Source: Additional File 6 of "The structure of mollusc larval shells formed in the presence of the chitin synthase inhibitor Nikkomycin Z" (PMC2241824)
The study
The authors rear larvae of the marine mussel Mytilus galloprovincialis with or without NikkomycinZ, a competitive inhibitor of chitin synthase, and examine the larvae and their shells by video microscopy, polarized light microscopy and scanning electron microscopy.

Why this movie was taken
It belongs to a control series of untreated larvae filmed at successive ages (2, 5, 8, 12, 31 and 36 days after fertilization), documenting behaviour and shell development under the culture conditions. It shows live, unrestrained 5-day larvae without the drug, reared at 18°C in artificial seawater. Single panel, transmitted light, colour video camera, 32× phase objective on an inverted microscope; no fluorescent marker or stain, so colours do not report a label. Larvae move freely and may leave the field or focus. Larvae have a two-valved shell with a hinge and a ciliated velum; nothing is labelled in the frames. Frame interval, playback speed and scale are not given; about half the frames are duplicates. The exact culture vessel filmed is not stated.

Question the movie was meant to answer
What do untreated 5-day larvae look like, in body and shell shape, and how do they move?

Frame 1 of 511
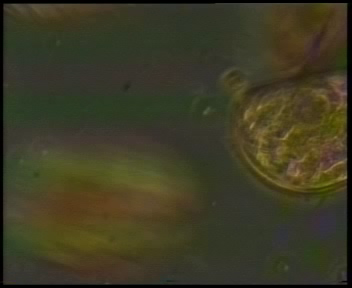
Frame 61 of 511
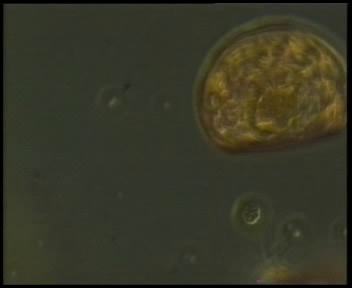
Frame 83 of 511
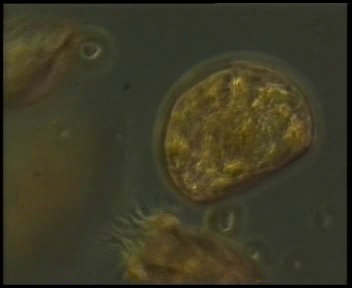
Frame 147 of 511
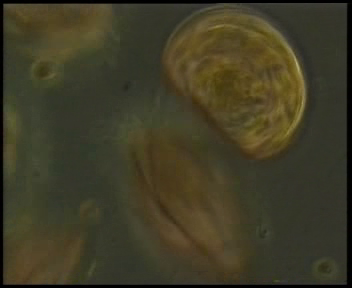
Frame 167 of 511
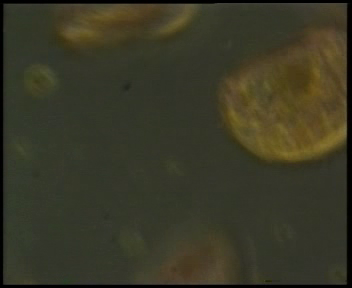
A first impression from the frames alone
Closed larva is turned by passing swimmers, with its near side carried along the passer's heading. Frames show the closed larva rotating in one sense with the early passers and in the opposite sense with the later ones. Each time the hinge side moves in the passer's direction, and rotation nearly stops once the passer has gone. At low Reynolds number, backward ciliary wash and water dragged forward by the rigid shell should turn a neighbour in opposite senses. The observed sense suggests (inference) that contact or drag beside the trailing shell dominates. A dense culture could therefore passively stir its resting larvae.

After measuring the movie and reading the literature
Closed mussel larva turned by passing swimmers
In one film of live 5-day mussel larvae, one shut larva turns half a turn one way and then back while neighbours swim past; its turning goes with 6 of 9 passes, most clearly the fastest one, but three passes do not fit and the cause is untested.

What could not be tested comes first. There is no film of a shut larva alone, no dead shell, no flow tracer and no depth, so cause and mechanism stay inference. The counts concern one larva.

The turning is real. Registering the shut larva to itself gives about 187 degrees counter-clockwise over frames 1-93 and about 181 back by frame 163; bare frames agree, and the same tracker gives at most 1.3 degrees on a still larva.

The link to passers is partial. Larva and passer turn in the same sense in 6 of 9 passes, which a sign test cannot tell from chance (P = 0.25). Passer sweep and rotation rate correlate (r = 0.52, above every circular shift; 0.39 without the last bout), but the bouts are few and long and I marked the passers by hand. Frame by frame the signs agree in only 62% of fast frames, and 54% without the last bout.

The best case is the swimmer of frames 137-161: it swept +179 degrees and the larva turned +120. At its closest the larva's rim moved 9-12 px/frame in the passer's direction, the passer 23; afterwards the larva turned 2 degrees in eight frames. A neighbour in contact at frames 113-133 also fits (+46 and +34).

Against it: a blurred swimmer crossing over or under the body swept +180 while the larva turned -50; a distant swimmer and a neighbour approaching from below also disagreed; the larva turned 23 degrees as that neighbour closed in with almost no sweep; and it turned 15 degrees at frames 50-61 with no near neighbour in view. So 'each time' and 'rotation nearly stops' are too strong.

None of five other movies clearly repeats it. One larva in the treated 8-day movie and one in the 2-day movie, both with cilia at the rim, turned about 100 degrees with almost no close passer in sampled frames, at about 1 degree per frame. Self-rotation could explain the slow turning here, less easily the 12.8 degrees per frame peak. Cilia are not clearly visible on this larva, so those are not strict controls. Shut larvae in the untreated 8-day movie only drifted.

I judge that close passers drove the last bout and the contact turn (0.75). Contact, drag, the passer's own spin and ciliary current are not separated. Stirring of a whole culture is untested.

The source paper's passages read, Figures 1, 4 and 11 and table do not mention it. The nearest paper opened shows algae entraining small particles; what remains new is rotation of an equal-sized resting sibling, in one animal.

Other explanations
1) Self-rotation by the larva's own, partly exposed cilia. For: S12 and S5 larvae with rim cilia turn about 100 deg at roughly 1.4 and 0.8 deg/frame, with almost no close passer, while S12's adjacent neighbour stays still; f50-61 here is 1.3 deg/frame; faint streaks at the free margin at f25 might be cilia. Against: no clear velum in most close-ups; peak is about 9 times faster; sense reverses with the passers. Explains everything 0.12; contributes at some frames 0.4.
2) Out-of-plane or off-field swimmers. For: P3 crosses blurred during -35 deg at f31-41; right side often cut off. Against: not needed for P8. Contributes at some frames 0.5.
3) Stage movement dragging the dish water. For: stage shifts at f58-59 and f74-77. Against: only +2 deg during the shift of f164-171. Main cause 0.05.
4) Ciliary backwash stronger than drag. Predicts opposite sense: seen in 3 of 9 (P3, P4, P6 approach), against 6 of 9. General rule 0.1.
5) Tracking artefact. Against: bare frames show the half-turns; still control within 1.3 deg. 0.02.

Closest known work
Nearest opened: PMC4992151 (passages): Chlamydomonas entrains microparticles in rare close encounters, particles sliding along the no-slip body almost co-moving with it; it also cites enhanced rotational diffusion in bacterial baths. Same: a passive object carried by the near field of a swimmer. Differs: particles much smaller than the swimmer, translation, an alga. Left as new: an equal-sized resting sibling, rotation, a bivalve larva, in one animal.
Not opened, abstracts only: PMC5829160, modelled orbits of two interacting swimmers; PMC10206458, Paramecium scattering from fixed pillars; PMC3867405, snail veliger swimming speed, no encounters in the abstract.
No paper on shut bivalve larvae turned by neighbours appeared in 5 title/abstract searches of open papers.

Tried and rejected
Two-frame registration failed at f75 (correlation 0.30, stage move), replaced by single-frame steps with a wider search there. The margin was searched for beating cilia: inconclusive, faint streaks at f25 near compression blocks. S12's lower-pair track failed at steps (0.16, 0.32) and was not used. S7 rotation at f381-385 coincides with stage motion and is not counted as a bout. The circular-shift test is reported but not treated as strong, because bouts are few and passers were marked by hand with rotation already known. No frame interval or scale, so no rate per second or Reynolds number.

